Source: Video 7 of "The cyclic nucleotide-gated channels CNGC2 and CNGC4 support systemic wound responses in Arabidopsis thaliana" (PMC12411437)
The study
The authors wound one leaf or the main root of Arabidopsis plants by crushing with tweezers, and test whether members of the CNGC family of ion channels take part in signalling from the wound to the rest of the plant. They measure defence gene expression and image calcium in wild type and channel mutants.

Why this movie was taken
It is the leaf-wounding recording for a plant carrying the cngc2-1 mutation, to be compared with wild type. The plant expresses the calcium sensor GCaMP3 throughout (35S promoter; green, brighter when calcium rises). Single panel: a whole plant about 2 weeks old, grown on gel medium, with leaves and roots, under a fluorescence zoom microscope. One image every 2 s; the printed clock (min:s) runs from 00:00 to 04:18. Scale bar 1000 µm. Recordings began about 1 min before wounding, but the wounded leaf and the moment of wounding are not marked in the frames supplied, and the movie may be trimmed.

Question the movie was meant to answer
After one leaf is crushed in a cngc2-1 plant, does calcium change, where in the plant, and when?

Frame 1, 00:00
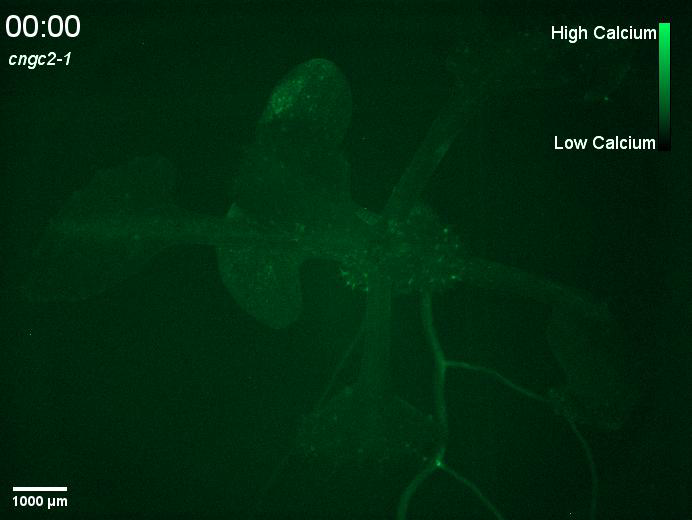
This is an *Arabidopsis* rosette at rest or close to it, with expanded leaves joined through their petioles and veins to a short stem, young leaves around the shoot apex, and a branched root below. Plant cells keep cytosolic calcium near 100 nM, far below the level in the cell wall and vacuole, so opening channels lets it surge in. In wild type, other work shows that crushing a leaf releases glutamate into the wall space, and glutamate receptor-like (GLR) channels help carry a calcium wave along the vasculature to connected leaves within a minute or two, where it promotes jasmonate defence. CNGC2 is a plasma-membrane calcium-permeable channel; this mutant tests whether that signalling survives without its normal function.

GCaMP3 is dim in most blades and petioles, consistent with low calcium, and no vein or leaf stands out as carrying a wave. The exceptions are a patch near the tip of one leaf, points among the young central leaves, probably trichomes or small groups of cells, and the roots, especially one branch point. The patch could be local calcium activity or handling stress, but a single-wavelength sensor also brightens where expression is higher or tissue is in better focus. No crush damage is evident, so I read this as the probable pre-wound baseline.

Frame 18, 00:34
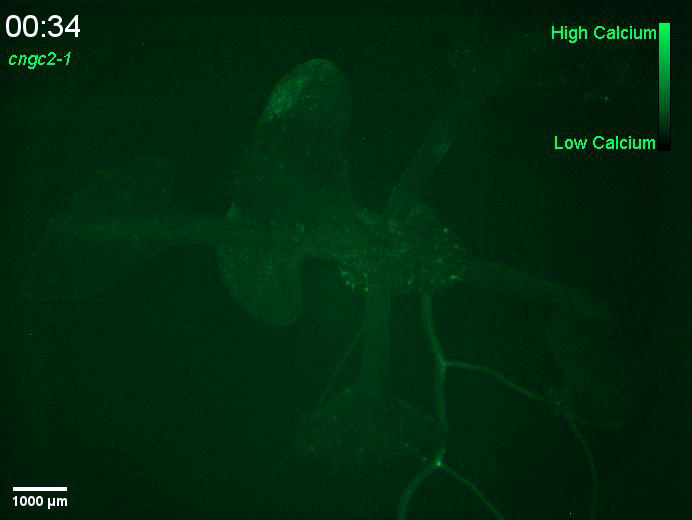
The plant stays at rest through these 34 seconds. GCaMP3 does not rise along any vein, petiole or root, and no leaf shows crush damage, which fits a wound that has not yet been made. The cells are therefore probably holding cytosolic calcium steady, with pumps and exchangers balancing whatever leaks in, and this mutant shows no spontaneous plant-wide calcium waves over this period.

The bright patch near one leaf tip keeps its place and roughly its extent, as do the points among the young leaves and the root branch point. In wild type, a wound-triggered wave would have crossed millimetres of vasculature in this time, so the patch is not the front of such a wave. Its persistence makes stronger sensor expression, better focus or a standing local calcium elevation more likely than a brief transient, though intensity alone cannot separate these.

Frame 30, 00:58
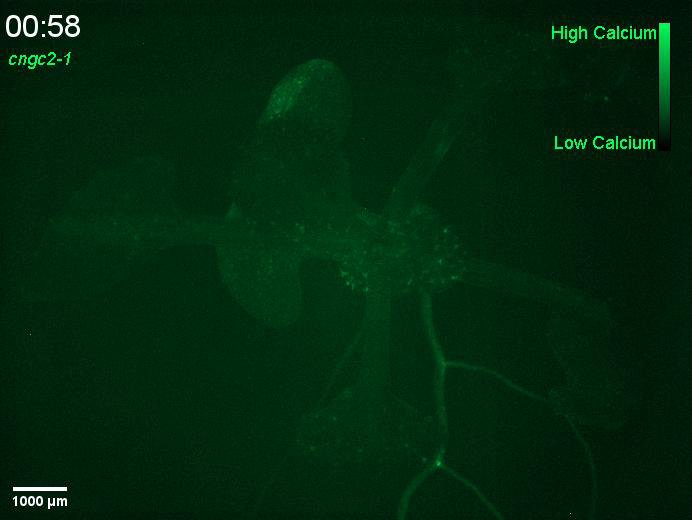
The plant remains at rest to the end of its first minute. GCaMP3 shows no sustained rise or spread in any blade, petiole, vein or root, and the small brightness differences are no larger than the flicker between neighbouring moments. The leaf-tip patch, the points among the young leaves and the root branch point all stay put, so none is sending calcium activity into neighbouring tissue. No leaf looks crushed, and with wounding planned at about one minute, this is probably the last of the baseline.

A quiet baseline does not mean that the mutant's resting calcium is normal. GCaMP3 is dim at resting levels and reports small differences poorly. In other work, plants lacking CNGC2 are stunted, sensitive to external calcium and have defences partly switched on before any attack, so this plant may enter wounding from an altered state. What these frames do provide is a steady reference against which a wound-triggered surge should stand out.

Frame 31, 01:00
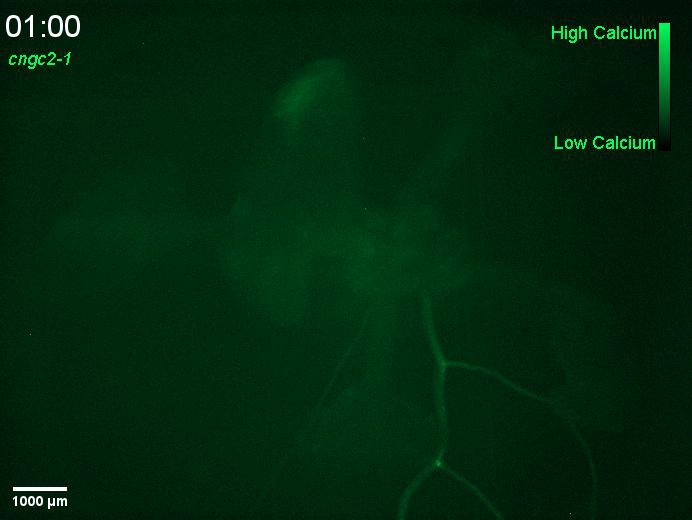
The shoot has probably just been disturbed mechanically, and its cells show no clear calcium response yet. Within 2 s, the leaves, petioles and young central leaves shift slightly and lose sharp detail, while the roots, held on the gel, stay crisp and equally bright. A refocus of the microscope would have blurred the roots too, so the rosette itself has probably been lifted or pushed, as when tweezers grip a leaf. No tweezers or crushed tissue can be seen, so this suggests the wounding step without proving it.

The points among the young leaves vanish and the leaf-tip patch softens because the tissue is out of focus, not because calcium fell. No GCaMP3 surge leaves any one leaf. If cells have just burst, calcium entry would begin locally, and in wild type the wave needs longer than this to reach other leaves. Bending alone can also open mechanosensitive calcium channels, so an early brightening could reflect touch as well as damage.

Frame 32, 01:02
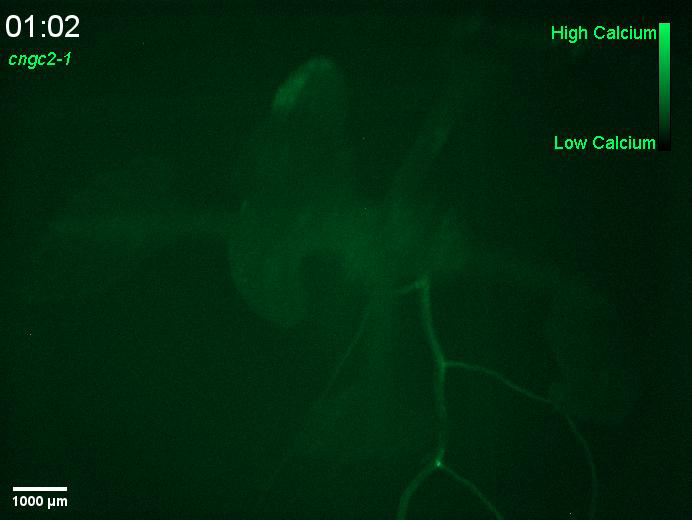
The shoot is still being moved, and its cells show no calcium response that can be told apart from that movement. Several leaves shift and regain some of their outline within 2 s, while the lower roots stay in place at the same brightness, so the force is still acting on the rosette. The petiole and lower blade of one upper leaf now stand out while its outer part is barely visible. That leaf may be the one gripped, with the tweezers tilting or shading it, but no crush is visible.

The leaf-tip patch becomes narrower and crisper as its leaf tilts, and a short side root appears at the top of the main root, probably uncovered or brought into focus by the shifting shoot. Neither is good evidence of calcium entry, because GCaMP3 does not rise progressively along a vein or root. Any early influx at damaged cells could still be hidden by the blur.

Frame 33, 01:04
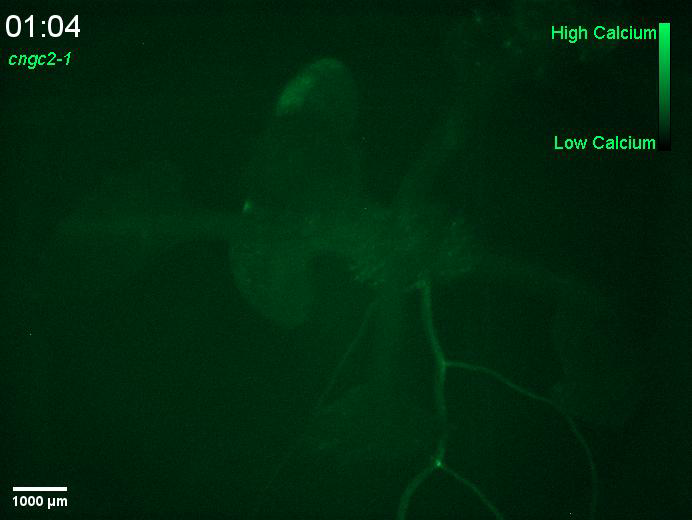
The rosette is settling back toward focus, and the first possible sign of calcium entry at a wound appears in the outer blade of the upper leaf suspected of being gripped. Scattered bright GCaMP3 points now show there, where almost nothing was visible 2 s ago, while its petiole blurs and shifts. If those cells were just crushed, calcium from the wall space and vacuole would flood torn or leaky cells at once, without needing CNGC2. The points could equally be trichomes or blade surface tilting into focus, so they mark a candidate wound site, not a proven one.

The points among the young leaves return as fine detail, supporting the earlier view that they had only lost focus. A small spot brightens at a leaf margin beside a crossing petiole, too isolated to be a travelling wave. GCaMP3 shows no clear rise along the petioles, and the roots are unchanged, so no systemic response is evident yet.

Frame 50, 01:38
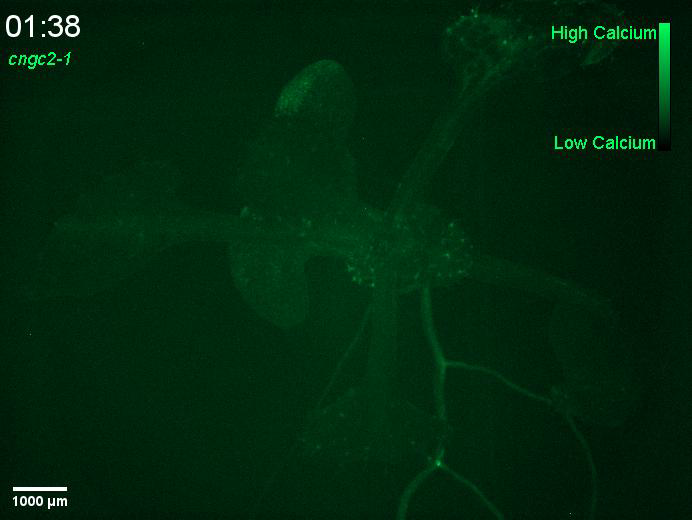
The upper leaf is almost certainly the wound site, and a calcium front is now leaving it. Its outer blade is already a crumpled mesh with bright edges and points by 01:06, which strengthens the earlier suspicion that it was crushed. From about 01:20, GCaMP3 brightens in strands at the blade base that converge on the petiole, and the brightening then moves down the upper petiole, advancing nearly a millimetre between about 01:26 and 01:38. The petiole and blade base stay in place to within about 10 µm, so refocusing cannot explain an edge that advances in order, although a loose flap of the crushed blade does shift.

The front moves at roughly 70 µm/s, near the slow end of the 60 to 1000 µm/s reported for vascular calcium waves in other work [PMC9586480]. Its path along the strands fits cells beside the veins admitting calcium as leaked amino acids, glutamate among them, flow or diffuse past and open GLR channels. The movie shows the calcium, not the messenger. The other blades and the roots do not rise, as expected while the front is still in the wounded leaf.

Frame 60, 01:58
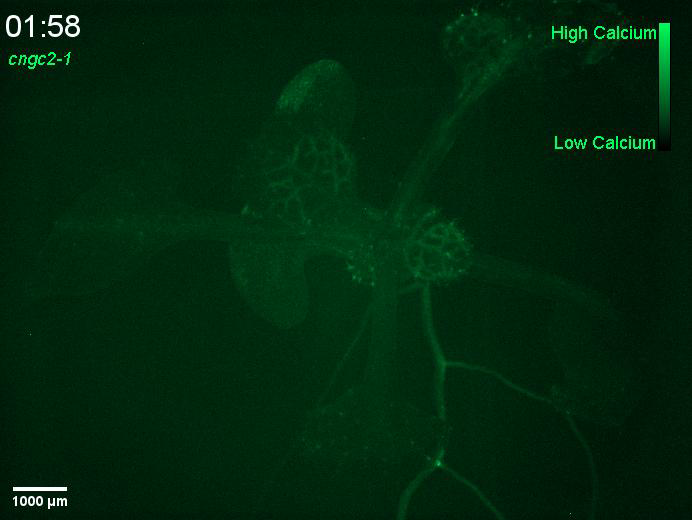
The calcium signal now passes from the wounded leaf into unwounded ones, so transmission is possible in this *cngc2-1* plant. The bright strand in the wounded leaf's petiole extends faintly to the shoot by about 01:40 to 01:46. GCaMP3 begins to rise along the veins of a young leaf beside the shoot centre at about 01:40, and the network is plain by 01:48. A broader blade on the other side, just below the leaf-tip patch, starts at about 01:46 and shows a clear branching network by 01:58. Both leaves keep their outlines while only their veins brighten, which points to calcium entry rather than refocusing.

The two leaves start about 35 to 45 s after the suspected crush, in the range known for wild type. Amino acids or pressure changes travelling in the vasculature probably open GLR channels in cells along the veins. The front is weak in the middle of the petiole and is not seen crossing the stem, perhaps because those veins lie deep. The other leaves, the patch and the roots do not rise, so the response is selective, perhaps following direct vascular connections.

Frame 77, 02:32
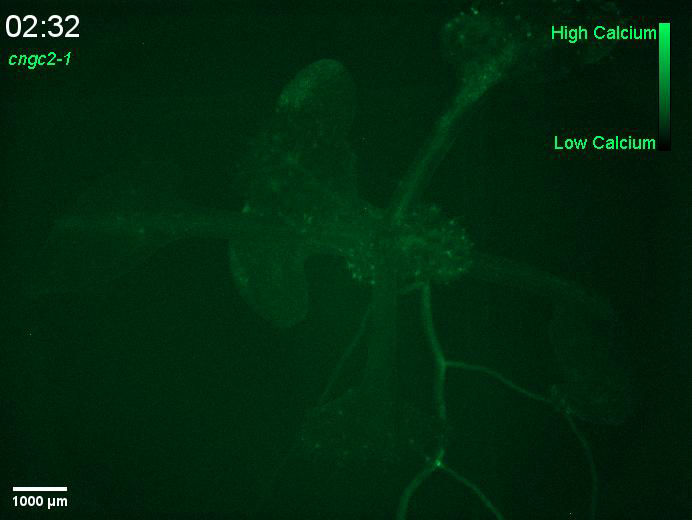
The calcium response in the two unwounded leaves peaks and then subsides, so their cells can clear calcium again without normal CNGC2. GCaMP3 is strongest in both vein networks around 02:04. From 02:10 to 02:16 the networks break into patches and a very faint haze appears between them, so calcium may also rise weakly in cells beside the veins. The broader leaf has lost half its rise by about 02:18, the young leaf only by about 02:28, so by 02:32 the young leaf is still clearly raised while the broader one keeps points and a faint midvein. Calcium pumps and exchangers are probably returning calcium to the vacuole and wall space as channels close.

The wounded leaf behaves differently: GCaMP3 keeps rising at its blade base and along its petiole, where the glow widens beyond the central strand, so cells around the veins are probably joining in. On the far side of the shoot, near the side root, a small patch in one leaf's blade starts to brighten at about 02:24 although that leaf does not move, a possible weak late response. The leaf-tip patch dims steadily with little movement, so either a standing elevation is fading or the tip is tilting. The roots do not change.

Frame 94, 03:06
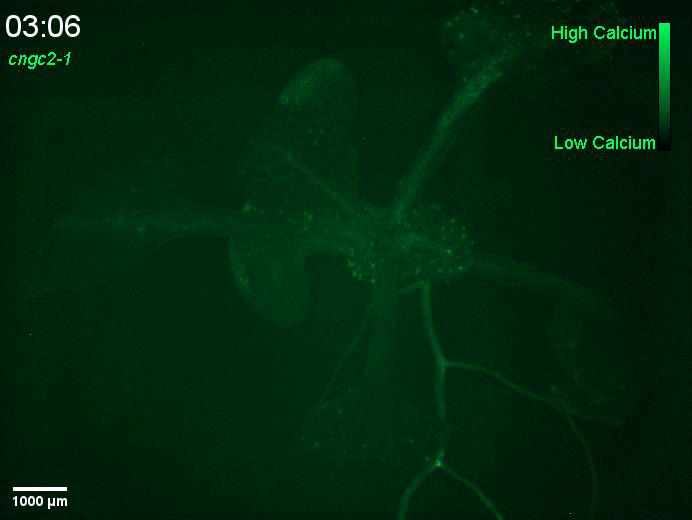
The first two responding leaves keep recovering, while a late, local calcium rise develops in the leaf on the far side of the shoot. In that leaf GCaMP3 brightens in two or three small patches with faint lines near them, plain by 03:06. The leaf stays in place, so refocusing is unlikely; the patches could be vein segments reached late and weakly, or tissue irritated where the side root meets the blade. They do not join into a full network.

The young leaf beside the shoot centre falls to about a quarter of its peak rise by 03:06, and the broader leaf to about a tenth. The broader leaf's midvein does the opposite, brightening slightly as the blade around it darkens and becoming a continuous line toward the shoot. Cells along it may be receiving a weak, prolonged signal, though the shoot is creeping slowly and focus could contribute, so I would not call this a second wave.

In the wounded leaf the elevation shifts toward the shoot: the blade base is brightest near 02:44 and then dims, while the lower petiole is still brightening. Damaged tissue is probably still feeding calcium-raising signals into connected cells, though no new front leaves it. The leaf-tip patch goes on dimming and the roots remain steady.

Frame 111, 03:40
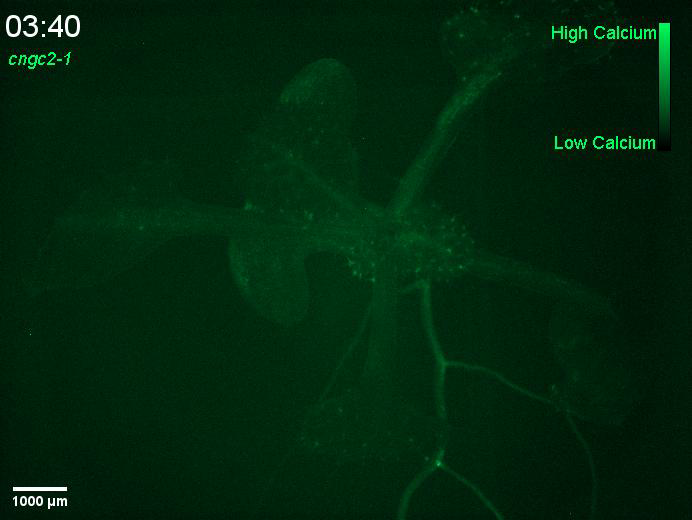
The shoot is not simply recovering: calcium signals persist along the main veins and are still growing in the far leaf. There, the patches of GCaMP3 keep brightening through 03:40 while the leaf holds its place, which strengthens the case for a slow, local response, although they still do not form a full vein network and their cause is open.

At the base of the young leaf beside the shoot centre, a short streak along the lower midvein brightens very slightly and stays lit at 03:40. It never went dark after the main response, and the change is small beside the leaf's earlier rise while the shoot creeps slowly, so I read it as a lasting elevation along the midvein rather than a second pulse.

The broader leaf's midvein also holds its brightness while the rest of its network stays low. The wounded leaf dims in its blade and blade base but goes on brightening slightly in the lower petiole. Continuing input from injured tissue, or slow clearance in cells next to large veins, could sustain all of these. No new front is visible and the roots are steady.

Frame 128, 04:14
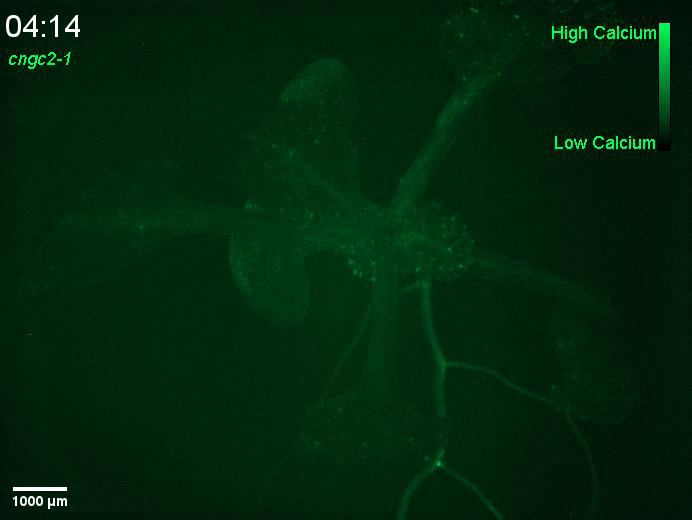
About three minutes after the suspected crush no new calcium wave starts, but the shoot has not returned to rest. The young leaf's veins remain raised by about a quarter of their peak rise, and the streak at its base is as bright as before, which fits a standing or slowly clearing elevation. The broader leaf's midvein keeps its brightness too; it only looks more diffuse because the blade around it has brightened slightly, perhaps from slow movement of the leaf.

In the wounded leaf the outer tissue has faded: the visible blade is at or below its level just after the crush and the blade base is nearly there. The lower petiole stays about as bright as it has been at any time, and brighter than the other petioles. Injured blade cells may have emptied or lost sensor, while living petiole cells stay elevated.

The patches in the far leaf are near their brightest, so a third unwounded leaf has probably responded, late and only locally. The roots are steady.

Signalling to distant leaves therefore does not strictly require normal CNGC2. GLRs or other CNGCs, such as CNGC19, which takes part in calcium signals to herbivore attack in other work [PMC12589707], may carry it.

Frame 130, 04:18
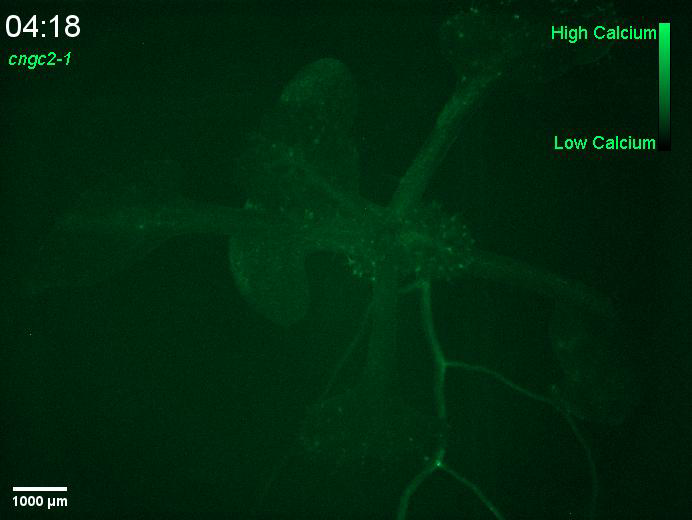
The plant does not visibly change over these last 4 s. GCaMP3 stays raised along the broader leaf's midvein, at the base of the young leaf's midvein, in the wounded leaf's lower petiole and in the patches of the far leaf. Any differences are within the flicker between neighbouring moments, and the roots are steady.

The movie therefore ends with a partly recovered systemic response in this *cngc2-1* plant: a calcium front left the crushed blade down its petiole, calcium rose along the veins of two unwounded leaves from about 35 to 45 s after the suspected crush, peaked near 02:04 and mostly cleared within the next minute, while a third leaf probably brightened late in small patches. No root response was visible. The lingering petiole signal probably reflects continuing input from injured tissue, although sensor level or focus could contribute. One plant shows that transmission is possible with this mutation, not that its speed, size or reach is normal.

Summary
Plant cells keep cytosolic calcium low with pumps and exchangers, so opening channels or torn membranes let it surge in. In wild type, other work shows wounding sends a GLR-dependent calcium signal along the vasculature to connected leaves. This *cngc2-1* plant rested until 00:58, with only standing GCaMP3 signals in a leaf-tip patch, the young central leaves and the roots. At 01:00 the rosette was disturbed, and by 01:06 one upper leaf was crumpled, making it the probable wound site. From about 01:20 calcium rose in strands at its blade base and moved down the upper petiole at roughly 70 µm/s, faintly reaching the shoot by about 01:40 to 01:46. Calcium then rose along the veins of a young leaf beside the shoot centre from about 01:40 and in a broader leaf from about 01:46. Both peaked near 02:04 and mostly cleared by 03:06, leaving the midveins raised. From about 02:24 to 02:40 small patches began to brighten in a third leaf and grew until the end. The wounded blade dimmed while its lower petiole brightened and stayed raised to 04:18. The leaf-tip patch dimmed through the movie, and the roots did not visibly change.

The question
Yes: calcium rises in the wounded leaf, travels down its petiole, and then rises along the veins of two unwounded leaves about 35 to 45 s after the suspected crush. A third leaf probably responds late, weakly and in patches. The frames from 01:20 to 02:04 show the spread best, against the baseline of 00:00 to 00:58; those from 02:10 to 03:06 show recovery. The movie answers the question largely, but the moment of wounding is inferred from movement and crumpling, the earliest calcium entry is hidden by blur at 01:00 to 01:04, and no front is seen crossing the stem. Normal CNGC2 is not strictly required for transmission. In the paper's one wild-type leaf-wounding movie the sequence is the same, with the first unwounded leaves rising about 10 s sooner on the clock and the larger one staying bright far longer. One plant of each, of different size and brightness, cannot show that the mutation causes this; replicates are needed.

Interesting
Only two unwounded leaves responded strongly, and a third rose slowly in isolated patches. The signal may follow direct vascular connections, with weakly connected leaves reached late, or the patches may be local irritation. I am confident of the two-leaf pattern, less of the third. Wounding leaves of known number and mapping their vein connections would test it.

The wounded leaf's elevation shifted from blade to lower petiole and outlasted the distant response. Injured blade cells may empty or lose sensor while petiole cells keep receiving glutamate or calcium, although slow movement could contribute. I am fairly sure calcium contributes, because the wild-type movie also ends with a bright petiole. A ratiometric sensor, with a glutamate sensor in parallel plants, could separate these.

The midveins of both leaves stayed raised after their smaller veins faded. Cells there may clear calcium slowly or receive prolonged input, although focus or the surrounding blade could mimic part of this. I am unsure. Vein-specific calcium sensors in wild type, *cngc2-1* and calcium-pump mutants, with decay times measured, would help.

